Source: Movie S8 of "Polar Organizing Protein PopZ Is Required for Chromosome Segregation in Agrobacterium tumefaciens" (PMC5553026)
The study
The authors delete popZ or tag PopZ in the rod-shaped bacterium A. tumefaciens C58C1, and follow PopZ, polar histidine kinases and the chromosome I centromere in live cells by time-lapse fluorescence microscopy.

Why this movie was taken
To follow PopZ and the centromere together. mChy-PopZ (red) is made from the native popZ promoter in a popZ deletion strain, as the only copy of PopZ. YFP-ParBI (green), from an inducible plasmid, marks the chromosome I centromere. Fluorescence is overlaid on grayscale phase contrast. The three panels appear to show the same field: green at left, both colours in the middle, red at right. Cells are on an agarose pad with ATGN medium at room temperature. The text gives 5-min intervals; no clock or scale bar is printed.

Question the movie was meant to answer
Where and when do PopZ and centromere foci appear or move as cells grow and divide, and does their timing compare or differ between the two daughter cells?

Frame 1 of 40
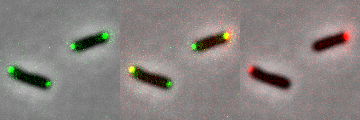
These rods of Agrobacterium tumefaciens do not elongate along their sides. In other work on this species, wall is added mainly at one end, the new pole made by the last division, while the old pole is largely inert. PopZ is a polar scaffold protein known to gather at the growing pole. After the centromere of chromosome I replicates, one copy normally stays at the old pole and its sister crosses the cell to the growth pole, where PopZ is thought to help hold it. Here mChy-PopZ is the only PopZ present, and YFP-ParBI binds near the centromere, so the movie can test whether PopZ arrives before, with or after the centromere at each pole, and whether the two daughters reset together.

Both cells have already duplicated and separated their centromeres, since each carries one ParBI focus at each end. PopZ is strictly unipolar: each cell has a single cluster, overlapping one centromere, while the other centromere sits at a pole with no detectable PopZ. The PopZ-marked end is therefore probably the growing new pole, though growth has yet to show it. The ParBI-only pole also shows that a centromere can stay polar without visible PopZ, perhaps through another anchor. Neither cell has an obvious constriction or a midcell PopZ focus, so division has not visibly begun.

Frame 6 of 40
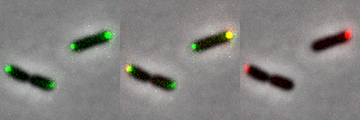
The lower cell has entered division. A shallow waist appears by frame 4 and becomes a deep constriction by frame 6, about 10 min later at the stated interval. Both its poles move outward, fitting a growth zone that has probably shifted from pole to midcell, as known in this species. The ParBI foci stay at the outer poles, so each future daughter already holds one centromere.

PopZ remains at its original pole, but its cluster looks weaker while the upper cell's stays bright. Bleaching alone would not easily explain that difference; PopZ may be leaving the old growth pole. A faint mChy-PopZ signal at the waist is suggestive but too weak to call a focus, so constriction has outpaced any clear PopZ relocation.

The upper cell is earlier in its cycle: it lengthens slightly without constricting, mainly by advance of its PopZ-marked end, supporting that end as the growth pole.

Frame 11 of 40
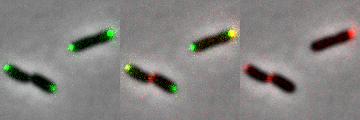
The dividing cell is now building a PopZ cluster at its division site, which will become the new pole of both daughters. mChy-PopZ at the constriction is barely above the cytoplasm at frame 7, forms a clear focus by frame 8, about 20 min after the waist appeared, and by frame 11 is as bright as the cluster at the original pole. That older cluster, dimmer than at the start, holds roughly steady meanwhile, so direct transfer from the pole cannot supply all of the gain in this interval. Recapture from a cytoplasmic pool and new synthesis are both possible. PopZ accumulates after constriction is already deep, and is unlikely to have started it here.

No ParBI focus joins PopZ at the constriction; both centromeres stay at the outer poles. PopZ thus arrives at the future new poles before any centromere, and does not need one there to gather. The halves tilt slightly against each other, so separation is probably near, but PopZ has not clearly split into two foci.

The upper cell keeps its bright unipolar PopZ and lengthens mostly at that end, without constricting, so PopZ is still with the growth pole.

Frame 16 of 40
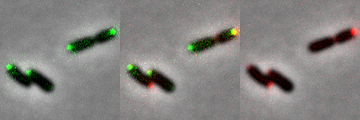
The lower cell divides, and its halves fall out of step before they come apart. In the half from the PopZ-free old pole, the centromere resolves into two ParBI foci at frame 12, while the halves are still joined end to end; their new poles slide past each other only at about frames 14-15. The cytoplasm was therefore probably already partitioned. One copy crosses that daughter and reaches the new pole by frame 15, about 15 min after the split. The stay-behind focus dims, perhaps because ParBI redistributes. The other daughter still shows a single centromere focus at its outer pole.

PopZ resolves at the parting poles into two unequal clusters: a stronger one in the daughter that kept the original PopZ pole, and a fainter one in its sister. The original-pole cluster meanwhile loses about half its signal. PopZ thus precedes the centromere, but its amount does not set segregation timing here; a difference in replication start or cell-cycle signalling is more likely.

The upper cell constricts from about frame 14, with both ends now moving outward and the waist nearer its PopZ-marked end, so its halves will be unequal. Its PopZ stays bright at the growth pole, with only a faint waist signal, so constriction again precedes clear PopZ relocation.

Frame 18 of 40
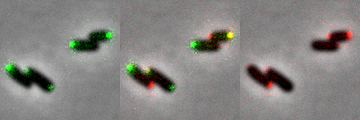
The upper cell separates between frames 17 and 18: two daughters in line at a deep constriction become side by side within one interval, about 5 min, whereas the lower pair slid past each other over several frames. A last wall link may have broken and released stored stress. However, fast mechanical separation was not found in the Proteobacteria surveyed elsewhere (PMC4999543), and in E. coli adhesion to the agar also makes sister rods slide side by side (PMC2818839).

PopZ gathers at one new pole in the same interval. The waist held little at frame 17, yet the daughter keeping the old growth pole now has PopZ at both ends, bright at its original pole and weaker at its new one; its sister's new pole has barely any. The same bias appeared in the lower pair, perhaps because PopZ leaving the old growth pole is trapped in that half once the septum closes. In both cells clear new-pole PopZ appears about 20 min after constriction begins, before separation in one and with it in the other. Separation evidently needs no large midcell PopZ cluster. The old-pole daughter is also born about 30% longer. Neither new pole has a centromere yet.

In the lower pair, the early sister's outer ParBI focus recovers, so that centromere was not lost. The other daughter still shows one centromere focus, so its delay persists.

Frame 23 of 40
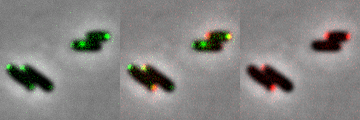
The delayed daughter of the lower pair now segregates its centromere. Its ParBI focus resolves into two at frame 19; one copy stays at the old pole while the other moves through the cell and reaches the PopZ cluster at the new pole by frame 23, about 20 min later. It starts roughly 35 min after its sister, although its new pole held the stronger PopZ cluster throughout. PopZ was thus in place to receive the centromere, but did not trigger its departure; ParA-driven transport after origin duplication is the likely mover.

The upper pair repeats the asymmetry. At frame 23 the daughter from the PopZ-free old-pole half splits its ParBI focus, and one copy is already well inside the cell, with little PopZ visible at its new pole. A strong PopZ cluster is therefore not needed to launch segregation. Its sister keeps one ParBI focus at the original growth pole, where PopZ persists while the new-pole cluster strengthens. In both pairs, then, the old-pole daughter goes first. Its greater birth length may contribute in the upper pair, but the lower daughters were born nearly equal, so unequal inheritance of cell-cycle regulators is the better guess.

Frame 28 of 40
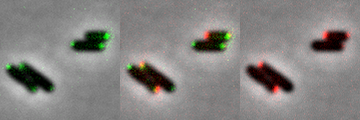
The early daughter of the upper pair carries its centromere across to the new pole, but the centromere does not settle there at once. The moving ParBI focus passes midcell at frame 24 and nears the new pole at frame 25. It then sits farther inside and looks more diffuse at frames 26-27, and is compact near the pole again by frame 28. With only a trace of mChy-PopZ there, weak anchoring could explain this; out-of-focus motion or ParBI redistribution could too. Transport thus needs no conspicuous PopZ cluster, while stable capture may.

Its sister still holds one ParBI focus at the original growth pole. PopZ in that daughter is tipping toward the new pole, whose cluster is the brighter in most frames from 24 on. The balance swings back at frame 27, so the handover is gradual and its frame-to-frame swings may include focus changes, but it continues well after separation.

In the lower pair, both daughters keep a centromere at each pole and PopZ only at the new pole. Those new poles advance while the outer poles barely move, supporting PopZ as a marker of the growth pole.

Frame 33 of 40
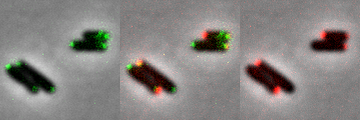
The delayed daughter of the upper pair now begins segregating its centromere. Its ParBI focus, compact at the original growth pole through about frame 31, spreads inward at frame 32 and by frame 33 separates into a polar focus and a weaker one deeper in the cell. This is probably the freshly duplicated centromere separating, though the two are still close together. It starts about 50 min after its sister was seen splitting, despite strong PopZ already waiting at its new pole. Both pairs thus show the same order: old-pole daughter first.

In that early sister, mChy-PopZ at the new pole grows from a trace into a small distinct focus by frame 33, after the centromere arrived. The ParBI focus stays near this pole, consistent with PopZ helping to hold it but not proving it.

The lower pair keeps unipolar PopZ and bipolar centromeres, with no clear constriction or midcell PopZ, so neither cell has visibly entered its next division. The early daughter there now lengthens faster than its sister, by about 11% against 6-7% over these five intervals.

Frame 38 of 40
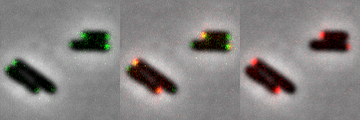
The delayed daughter of the upper pair completes centromere segregation, confirming that the spreading at frame 33 was sister centromeres separating. One ParBI copy stays at the original growth pole. The other is near midcell at frame 34, blurs along the cell at frame 35, perhaps because it is moving, and reaches the PopZ-marked new pole at frame 36, about 15 min after the split began. It overlaps PopZ as a compact focus by frame 37 and stays there, whereas its sister's centromere wavered at a PopZ-poor pole. That contrast fits PopZ-assisted capture, but one pair cannot prove it.

PopZ meanwhile fades from this daughter's original growth pole, finishing its handover to the new pole. The centromere left behind stays polar, so visible PopZ is not needed to hold it.

All four cells now share unipolar PopZ and bipolar centromeres. The lower pair shows no constriction or midcell PopZ yet.

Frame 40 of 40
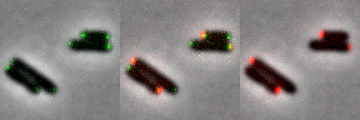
All four cells hold the post-segregation state, with PopZ at the new pole and a centromere at each end, and no clear new constriction or midcell PopZ. They do not grow alike. In the lower pair, the early daughter's PopZ-marked tip still edges forward past its neighbour's stationary old pole, again placing PopZ at the growth pole, while the late daughter has almost stopped elongating. Since frame 18 the early daughters have lengthened by about 72% and 53%, their late sisters by about 35% and 30%. In other work elongation stops before the divisome assembles at midcell (PMC5686542), so the stalled cell may be nearing division; crowding is another possibility. The brief dimming of ParBI at the advancing tip is within the usual flicker, so it does not show release of the centromere.

In the upper pair, PopZ sits slightly outside ParBI at both new poles. The offset points outward at opposite ends, so simple channel misalignment cannot explain it; PopZ probably forms a cap with the centromere on its cytoplasmic side.

Across both divisions, PopZ reached the division site after constriction began. It marked the new poles before stable centromere arrival, though only faintly in one daughter. The old-pole daughter segregated first both times, a consistent order but from only two divisions.

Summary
A. tumefaciens grows mainly from its new pole, where the scaffold PopZ gathers. Each rod began with one PopZ cluster and a centromere at both ends. Times assume 5-min intervals from frame 1. The lower cell constricted from about 15 min; mChy-PopZ formed a clear division-site focus by 35 min and equalled the original cluster by 50 min. The original cluster faded in steps, and the daughters parted by 65-70 min. The upper cell constricted from about 65 min and separated at 80-85 min; PopZ appeared at one new pole as it separated.

PopZ then marked the daughters' new poles unequally. In each daughter the centromere split, one copy staying at the outer pole and the other crossing to the new pole, usually in 15-20 min. ParA-driven transport is the likely mover. Splits appeared at about 55 and 90 min in the lower pair, and 110 and 155-160 min in the upper. By 195 min all four cells had again reached unipolar PopZ and bipolar centromeres.

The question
PopZ builds up at the division site about 20 min after constriction begins (frames 4-8 and 14-18), while the old growth-pole cluster fades, partly after separation in the upper pair. It marks the new poles before a centromere arrives. Centromeres hold the outer poles until each daughter segregates: 10-15 min before the lower daughters visibly part in one case, after separation in the other three.

The daughters differ. The one from the PopZ-free old-pole half segregates first, by about 35 min in the lower pair (frames 12-15 versus 19-23) and 45-50 min in the upper (frames 23-28 versus 32-37). It also elongates more between frames 18 and 40, by 72% versus 35% and 53% versus 30%. New-pole PopZ is stronger in the later daughter.

The movie answers where and in what order clearly, but generality only partly: it shows two divisions, and no daughter divides again. It cannot show what PopZ is required for.

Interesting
First, the daughter keeping the former growth pole gained more new-pole PopZ in both pairs, yet segregated later. PopZ released within that half may be trapped when the septum closes, while inherited regulators set segregation timing. Birth length differed clearly only in the upper pair, so size alone is a poor explanation. A companion PopZ movie from this study shows the bias in two of three divisions, so it is common but not fixed; the cause is a guess. Photoconvertible PopZ, with replication and CtrA-pathway reporters, could separate these.

Second, centromeres stayed at old poles without visible PopZ, and one wavered near a PopZ-poor new pole (frames 25-28) until PopZ became visible there later. This fits later work in which PodJ holds origins at the old pole and PopZ at the new one (PMC9239152). Confidence is moderate for the first, low for the wavering. Faster tracking in cells depleted of PopZ or PodJ would test it.

Third, the upper daughters went from end-to-end to side by side within one interval (frames 17-18), while the lower pair slid over several frames. Sudden failure of a last wall link is possible, but a survey found no fast mechanical separation in Proteobacteria (PMC4999543), and pad adhesion could drive sliding. The jump is clear, the mechanism uncertain. Millisecond imaging with wall labels, and mutants in wall-splitting enzymes, could test it.

